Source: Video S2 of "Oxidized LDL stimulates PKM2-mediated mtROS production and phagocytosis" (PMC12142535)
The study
The authors treat cultured mouse and human macrophages with oxidized low-density lipoprotein (oxLDL), a modified lipoprotein found in atherosclerotic arteries. They ask whether and how it affects mitochondrial reactive oxygen species and the uptake of particles such as bacterial fragments, beads and apoptotic cells.

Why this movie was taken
It is the treated half of a pair; Video S1 shows control macrophages in full medium. Here wild-type mouse peritoneal macrophages were pretreated with 20 µg/ml oxLDL for 24 h and filmed with apoptotic cell bodies. Imaging is label-free (NanoLive CX-A), so the single grey panel has no fluorescent marker and brightness does not report a specific molecule. Red arrows point to macrophages, yellow arrows to apoptotic cell bodies. The stated interval is 15 s over 45 min, but the file has only about 115 distinct images, which at 15 s would cover about 29 min, so the exact time span is unsure. No clock or scale bar is seen in the first and last frames.

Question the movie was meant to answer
What do the shape and behaviour of oxLDL-pretreated macrophages look like while they interact with apoptotic cell bodies?

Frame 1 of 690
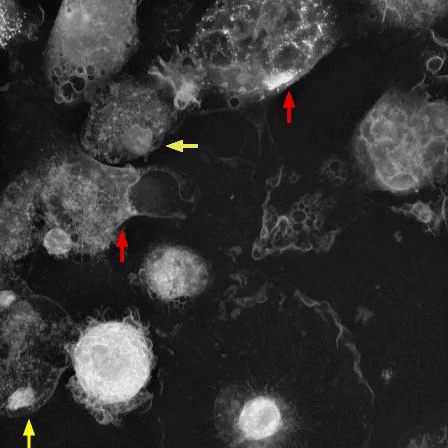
Peritoneal macrophages normally clear dying cells by efferocytosis. Surface receptors bind phosphatidylserine and other "eat-me" signals, Rac-driven actin pushes membrane around the target, and the sealed phagosome matures as lysosomes fuse with it. Here the macrophages have spent 24 h with oxLDL, which in other work enters through scavenger receptors such as CD36, loads cells with lipid and slows macrophage migration [PMC4270638]. The experiment asks how such cells shape themselves and behave when apoptotic bodies are in reach.

Contrast comes from refractive index, so dense or lipid-rich material stands out. The upper marked macrophage is spread and packed with high-index granules, probably lipid droplets, beside round low-index compartments and a dense patch at its edge. The lower marked macrophage carries a rounded, low-index compartment at its front, flanked by two thin arms. It resembles an open cup, but it could also be a large vacuole or the cell's own nucleus, because nucleoplasm is less dense than cytoplasm [PMC7732746]. One marked apoptotic body lies against this cell, granular with a compact inclusion that may be condensed chromatin; the other, at the lower left, is pale with a similar dense lump. Nearby unmarked round, dense cells carry ruffles or filopodia-like folds; their identity is uncertain. The targets are therefore within reach, but one frame cannot show whether any are being engulfed.

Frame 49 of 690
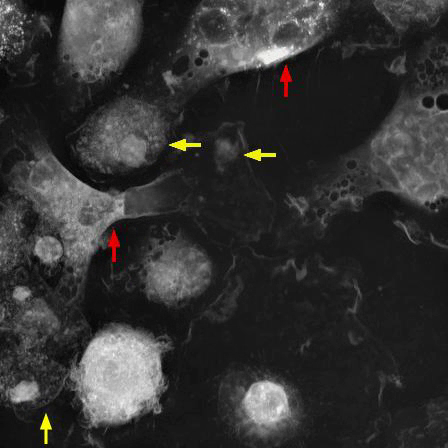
The macrophages are remodelling their edges quickly, over roughly 2 min if the 15 s interval holds, but none closes around a marked apoptotic body. The upper macrophage's ruffled fold, beside the granular body, collapses into a thin process that then withdraws, while round low-index vacuoles appear and enlarge at its base. This suggests macropinocytosis, in which actin ruffles fold back and trap fluid. Its lower margin draws back, leaving fine strands that are probably retraction fibres. The macrophage at the right extends toward a ruffled patch that now looks like its own lamella, also holding round vacuoles.

The lower macrophage narrows toward its low-index compartment, which stretches but keeps its outline, and a faint, broad lamella lies beyond it. That makes an internal compartment more likely than an open cup. A newly marked apoptotic body appears at this lamella's ruffled margin and has already begun to move inward across it. It may have settled from above, although a clump of folded ruffle would look similar. The granular body stays intact beside both macrophages, so proximity has not yet become uptake.

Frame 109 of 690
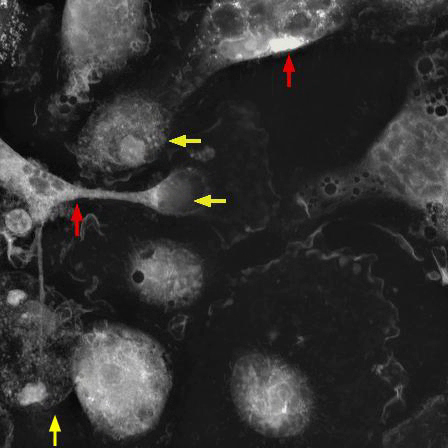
The lower macrophage carries an apoptotic body inward over its lamella until it merges with the compartment at its front. Over about 2.5 min, if the 15 s interval holds, the recently marked body travels along the faint sheet and enters the outline of the low-index compartment. Rearward actin flow could carry bound cargo this way. The body stays distinct there for a little over a minute as a dense clump, then spreads into a diffuse shade. The compartment was present before the body arrived, so it did not form as a cup around this cargo. The body may have entered a vacuole, or simply lie above or below the cell's own nucleus, and sealing is not shown.

Meanwhile, the macrophage's main mass pulls away from the compartment. Its neck thins into a long cytoplasmic bridge, and a second arm narrows to a taut strand, probably because both ends stay anchored while the cell contracts or migrates.

The granular apoptotic body remains intact. Nearby, a macrophage-like cell broadens its dense centre within a wide sheet with ruffled margins, so protrusive activity clearly persists after oxLDL.

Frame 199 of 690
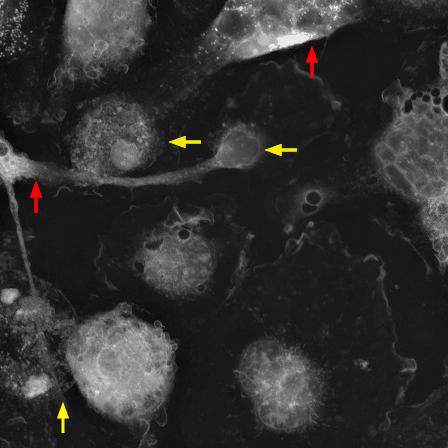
The lower macrophage's two ends crawl apart, and its leading compartment, still marked as an apoptotic body, moves outward with one of them. It advances behind the faint lamella, whose edge moves toward the upper macrophage, while the main mass withdraws the other way, partly out of view. The bridge between them stretches to nearly twice its length in nearly 4 min, if the 15 s interval holds. It also bows around the granular body, so it is not simply a taut tether.

A smooth, brighter rim now outlines the compartment completely and the body that entered it can no longer be told apart. A nuclear envelope beneath thin cytoplasm would look like this, and so would a closely enclosing vacuole. A small clump of granules beside the granular body joins the compartment's flank and spreads there into a granular cap. It may be a fragment picked up by the cell, or the cell's own vesicles drawn in around the compartment; either way this is attachment, not visible engulfment.

Elsewhere, ruffles come and go on several macrophage-like cells. The right-hand one retracts its extension, leaving round vacuoles in the thin remnant, again suggesting macropinocytosis. The granular body remains intact, so contact is still not leading to visible uptake.

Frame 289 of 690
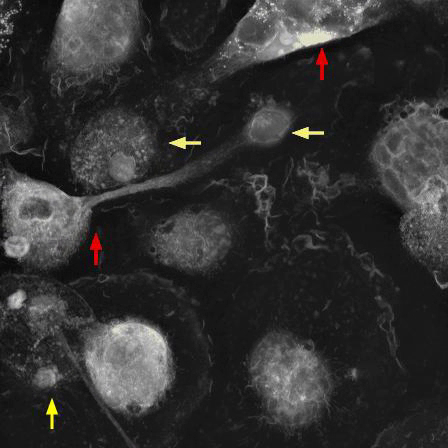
The lower macrophage's main mass now moves back toward its leading compartment after one of its rear links gives way. The second strand fades out between the main mass and the pale apoptotic body, while its far length stays stretched past that body beside the dense cell. The main mass then comes back into view rounded and moves inward along the bridge, which straightens. This order suggests stored tension and actomyosin contraction pulling a released rear forward, so the two ends no longer diverge. The leading compartment still advances toward the upper macrophage, so the marked target leads rather than being drawn in.

Inside the returning mass, paired low-index compartments become one irregular space, perhaps by vacuole fusion, though a shift in focal plane could mimic this. A rimmed inclusion nearby may be earlier cargo, but its entry was not seen.

The neighbouring dense cell loses its surface folds and spreads a broad circular lamella while its centre becomes more compact. Macrophage-like cells thus remain highly protrusive, yet the granular apoptotic body is still not engulfed.

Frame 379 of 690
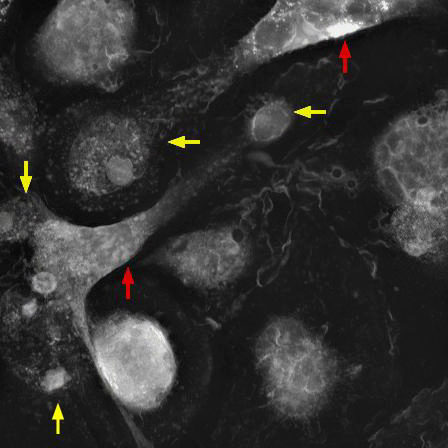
The lower macrophage shifts cytoplasm into its bridge, yet its leading compartment ends almost where it began. Over nearly 4 min, if the 15 s interval holds, the main mass advances and the bridge becomes a short, broad wedge, probably through rear contraction and cytoplasmic flow. The compartment's advance has stalled.

The main mass also rejoins the strand still lying beside the dense cell, so it is again attached there. Its concave edges suggest tension between attachments; the edge facing the granular body leaves a gap, so this is not engulfment. The rimmed inclusion travels with the macrophage, supporting internalized or firmly bound cargo, while the low-index space in the mass shrinks and disappears, perhaps by emptying or leaving the focal plane.

A neighbouring macrophage-like cell ruffles and gains round vacuoles, again consistent with macropinocytosis. A newly marked apoptotic body touches the lower macrophage's rear, but uptake is not visible.

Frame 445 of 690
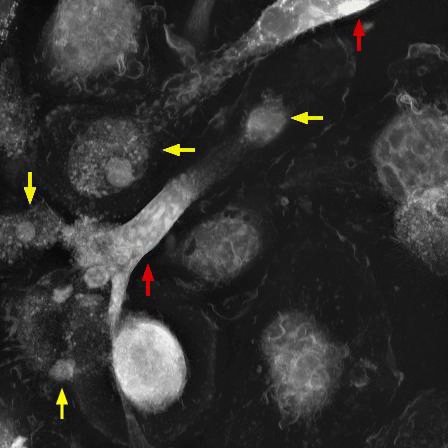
The lower macrophage is pouring its main mass into the bridge while its rear stays snagged on apoptotic material. Over nearly 3 min, if the 15 s interval holds, the wedge becomes a thick, straight column aimed at the leading compartment, which hardly moves. The trailing part turns granular and ragged. A round low-index vacuole shows there again, where one had vanished, which favours a shift of focus over emptying. Rear actomyosin contraction is probably driving cytoplasm forward while rear adhesions resist.

Behind it, the recently marked apoptotic body stretches toward the macrophage through a narrow contact, and dense lumps of the pale body shift the same way. The macrophage therefore seems to bind and drag these targets without visibly engulfing them. The rimmed inclusion keeps pace, and the dense cell beside the rear strand is also displaced, consistent with traction.

The leading compartment's rim blurs, which may be only a focus change. The upper macrophage narrows and withdraws, leaving a ruffled, reticular tail near the still-intact granular body.

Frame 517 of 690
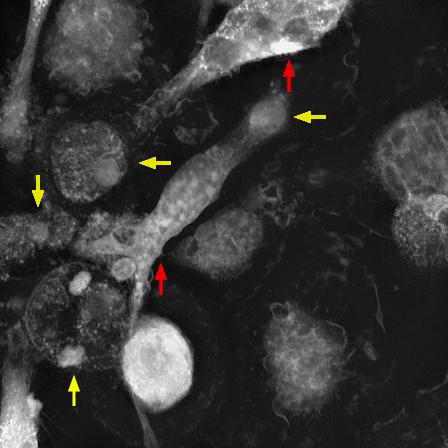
The lower macrophage has closed most of the gap to its leading compartment by flowing forward while the compartment stays almost still. Over about 3 min, if the 15 s interval holds, its column lengthens through the bridge, with only a thinner stretch left before the compartment at its tip. A long oval region with coarse bright mottling rides inside the column. It could be a nucleus with clumped chromatin or a crowd of dense organelles. If it is the cell's nucleus, the leading compartment would be a second nucleus or a vacuole holding the marked body. Sealing or digestion still cannot be seen.

The rear follows slowly. Its vacuole becomes irregular and the strand beside the dense cell turns thin and beaded, suggesting a weakening anchor. The two apoptotic bodies at the rear shift with the macrophage, strengthening the case for binding and traction without engulfment. The pale one gains a crisp, round outline, perhaps because it detaches and rounds up, though better focus is also possible. The rimmed inclusion now lies in the cleft beside it, so surface-bound cargo seems likelier than internalized.

The upper macrophage reverses its withdrawal, swelling back alongside the leading compartment while its tail compacts. The granular body is displaced away but remains whole, with no cup forming.

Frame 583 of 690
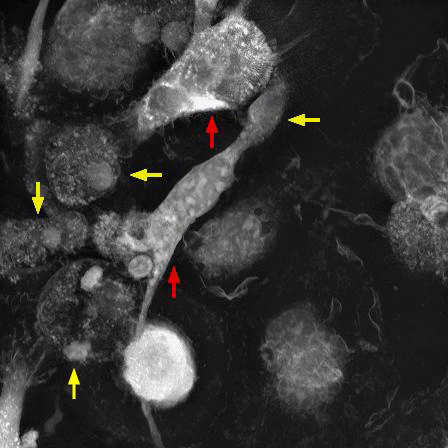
The upper macrophage is hauling its body toward the granular apoptotic body and sliding along the lower macrophage's leading compartment, while no inward delivery of the marked target is seen. Over nearly 3 min, if the 15 s interval holds, the upper cell's trailing mass comes into view and its dense cytoplasm moves into the tail it had already laid down, whose tip stays almost stationary and turns blunt. Its far edge becomes finely striated, with thin strands left behind. This is probably actomyosin contraction of a releasing rear, with retraction fibres. The granular body remains whole.

The lower macrophage's mass creeps forward, but its junction with the compartment narrows into a waist just ahead of the mottled region. The compartment's end elongates, its tip reaching along the upper cell's flank. The waist could reflect tension or cytoplasm draining back; pinching off is not shown.

Behind, the rimmed inclusion and pale body again shift with the macrophage, supporting traction. The neighbouring marked body is left behind as a gap opens, so that contact appears to be failing without uptake.

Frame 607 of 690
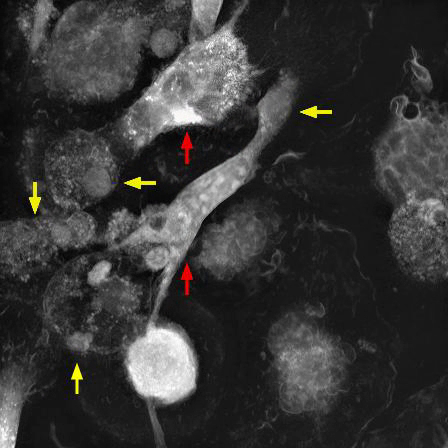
The two marked macrophages are parting. In about 1 min, if the 15 s interval holds, the upper one pulls its striated rear off the lower cell's leading compartment, leaving strands across a new gap, while its front closes on the granular body. Its dense patch, rear and front all move forward in the same interval, so the cell is travelling as a whole, with a contracting tail probably keeping pace with the front. The granular body still shows no cup around it.

The lower macrophage slides further along its axis and slims. Its waist persists but smooths into a tapered neck, which argues against pinching off. The leading compartment moves slightly outward with a frayed tip, behaving more like the cell's leading end than cargo being drawn in.

At the rear, the tail sharpens into a point, and the rimmed inclusion and pale body keep following. The neighbouring marked body also shifts the same way despite its gap, so I was too quick to suggest that contact was failing; thin tethers probably remain. None of these targets is visibly engulfed.

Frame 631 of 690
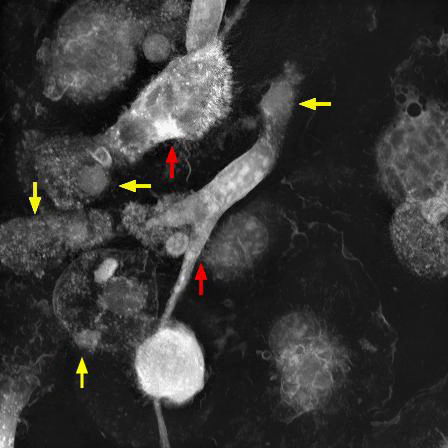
The upper macrophage has now brought its front to the granular apoptotic body, and a curled membrane fold appears at the contact. Over about 1 min, if the 15 s interval holds, the fold emerges first as a faint arc and then sharpens into a small loop. An actin ruffle, the usual start of a cup or macropinosome, would look like this, but it covers only a small part of the body. It could also belong to the granular body, which would question its apoptotic identity. The macrophage's rear keeps retracting from the lower cell's leading compartment, bristling with fine processes that are probably retraction fibres.

The lower macrophage streams forward, its mottled region reaching the base of the neck. One rear process shortens and the rear vacuole disappears, while the strand to the dense cell holds and that cell shifts along. The rimmed inclusion and both rear apoptotic bodies also follow, supporting tethering. The leading compartment still moves outward behind a ruffled tip.

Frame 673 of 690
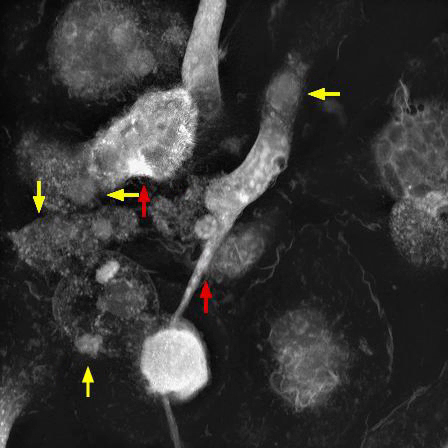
The upper macrophage lets go at its rear and surges onto the margin of the granular apoptotic body. Over nearly 2 min, if the 15 s interval holds, it first creeps, then moves two to three times faster for about half a minute and shortens, baring the end of the elongated cell it had overlapped. Slow tension followed by sudden displacement suggests actomyosin pulling against an adhesion until it fails. The curled fold had already rounded into a blob and faded, more like a ruffle collapsing or closing around fluid than a growing phagocytic cup. The macrophage now overlaps the body, which blurs, perhaps from focus, but overlap is not engulfment.

The lower macrophage retracts its rear process into a stub, leaving ragged granular material behind. I had treated this as its own tail, but it is probably shed membrane or bound debris. Thin looped folds flicker in the gap this opens above the pale body, so some membrane there is still ruffling, though its owner is unclear. Cytoplasm widens the neck up to the leading compartment, further weakening pinching-off, and a vacuole appears at the column's flank. The rimmed inclusion and pale body still follow.

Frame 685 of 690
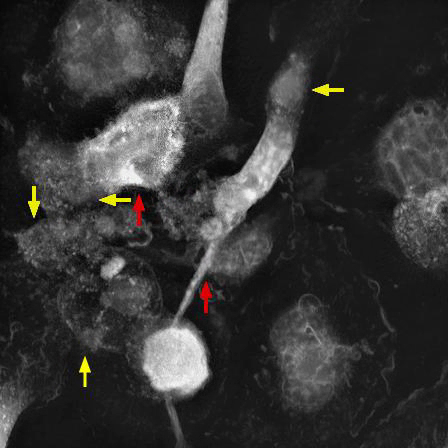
The upper macrophage keeps gliding over the granular apoptotic body, slowing after its surge, and still forms no visible cup. In about 30 s, if the 15 s interval holds, its bristled rear and its front shift the same way, probably as actomyosin contraction draws up the rear behind a moving front. The elongated cell it is leaving spreads its exposed end into a thin foot, as a cell regaining free substrate would.

The lower macrophage slides on toward its leading compartment, which moves slightly outward, so the marked target is still not drawn inward. The flank vacuole vanishes within one image, and fine processes later appear nearby, so it was probably a transient ruffle pocket or emptying vacuole. The rimmed inclusion follows, and the tail still holds the dense cell.

A neighbouring macrophage-like cell raises a looped fold and a curled ruffle, so actin protrusion remains active. The lowest marked body's dense lump dims, perhaps from focus, so I cannot call it digestion.

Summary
Macrophages clear apoptotic cells by binding them, extending actin-driven membrane around them and sealing a phagosome. In this movie, oxLDL-pretreated macrophages stay motile and contact several targets, but no uptake is seen from open cup to closure. Times assume 15 s per distinct image.

By about 4.5 min, one marked body has travelled inward over the lower macrophage's lamella and blended into a rounded compartment at the cell's front. That compartment was there from the start, so it is not a cup formed around the body. By about 8 min, the cell's two ends have moved apart, stretching a long bridge, and a small granular clump has joined the compartment's flank. From about 10 min, after a rear strand gives way, the main mass returns and flows toward the compartment, probably by rear contraction. It forms a thick column by 18 min and nearly reaches the compartment by 21 min, while the compartment stays at the leading end. Apoptotic material at the rear shifts along, as if tethered.

The upper macrophage first narrows and withdraws, then returns and pulls in its rear. It slides over the granular body after about 26 min, with a brief surge near 28 min and without a visible cup. Other macrophage-like cells keep ruffling and forming transient vacuoles.

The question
The movie answers the question partly. The marked macrophages change from broad to elongated, with long necks, strands and contracting rears (frames 1, 199, 445, 607). They touch, probably tether and slide over apoptotic bodies. One body enters the outline of a compartment (frames 61–109), but sealing, inward transport and digestion are not shown. The granular body remains whole until late overlap and blur obscure it (frames 607–685).

The authors describe a distorted shape with thinner, longer filopodia. Many of the long processes here behave as stretched bridges, rear strands and retraction fibres rather than growing filopodia. In the control movie (Video S1), a marked macrophage with a broad lamella brings a compact body to a place beside its nucleus in about 4–5 min, as uptake would look, although closure is not resolved there either. Another control macrophage also stretches into a long spindle and trails fine fibres. Elongation is therefore not unique to oxLDL, and with a few cells and different targets in one field each, the pair cannot show that oxLDL causes these shapes or impairs engulfment. Mitochondrial reactive oxygen species are not visible.

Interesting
1. The marked compartment stays at the lower macrophage's leading end while cytoplasm flows toward it (frames 199–685). Its early presence (frame 1) and smooth rim fit a nucleus, but a mottled oval region in the column (frames 445–631) could be a nucleus too. The compartment may thus be a second nucleus, or a vacuole that holds the body without carrying it inward. Confidence: high for position, low for identity. Test with pH-sensitive labelled apoptotic cells, a macrophage nuclear dye and a membrane marker.

2. The rimmed inclusion and rear apoptotic bodies shift with the lower macrophage (frames 445–685). Binding may transmit traction while engulfment fails; in other macrophages, losing WDFY3 impairs uptake but not binding of apoptotic cells [PMC9789999]. Shared substrate or debris could also couple them. Confidence: moderate. Test by masking phosphatidylserine or blocking integrins, with traction microscopy.

3. Low-index vacuoles come and go near ruffles (frames 49, 199, 379, 673–685). Macropinocytosis may continue while particle uptake lags, perhaps because fluid uptake and cup closure differ in their actin or membrane needs. Confidence: moderate for vacuole turnover, low for mechanism. Test with fluorescent dextran, F-actin and phosphoinositide reporters, comparing oxLDL-treated and control cells.

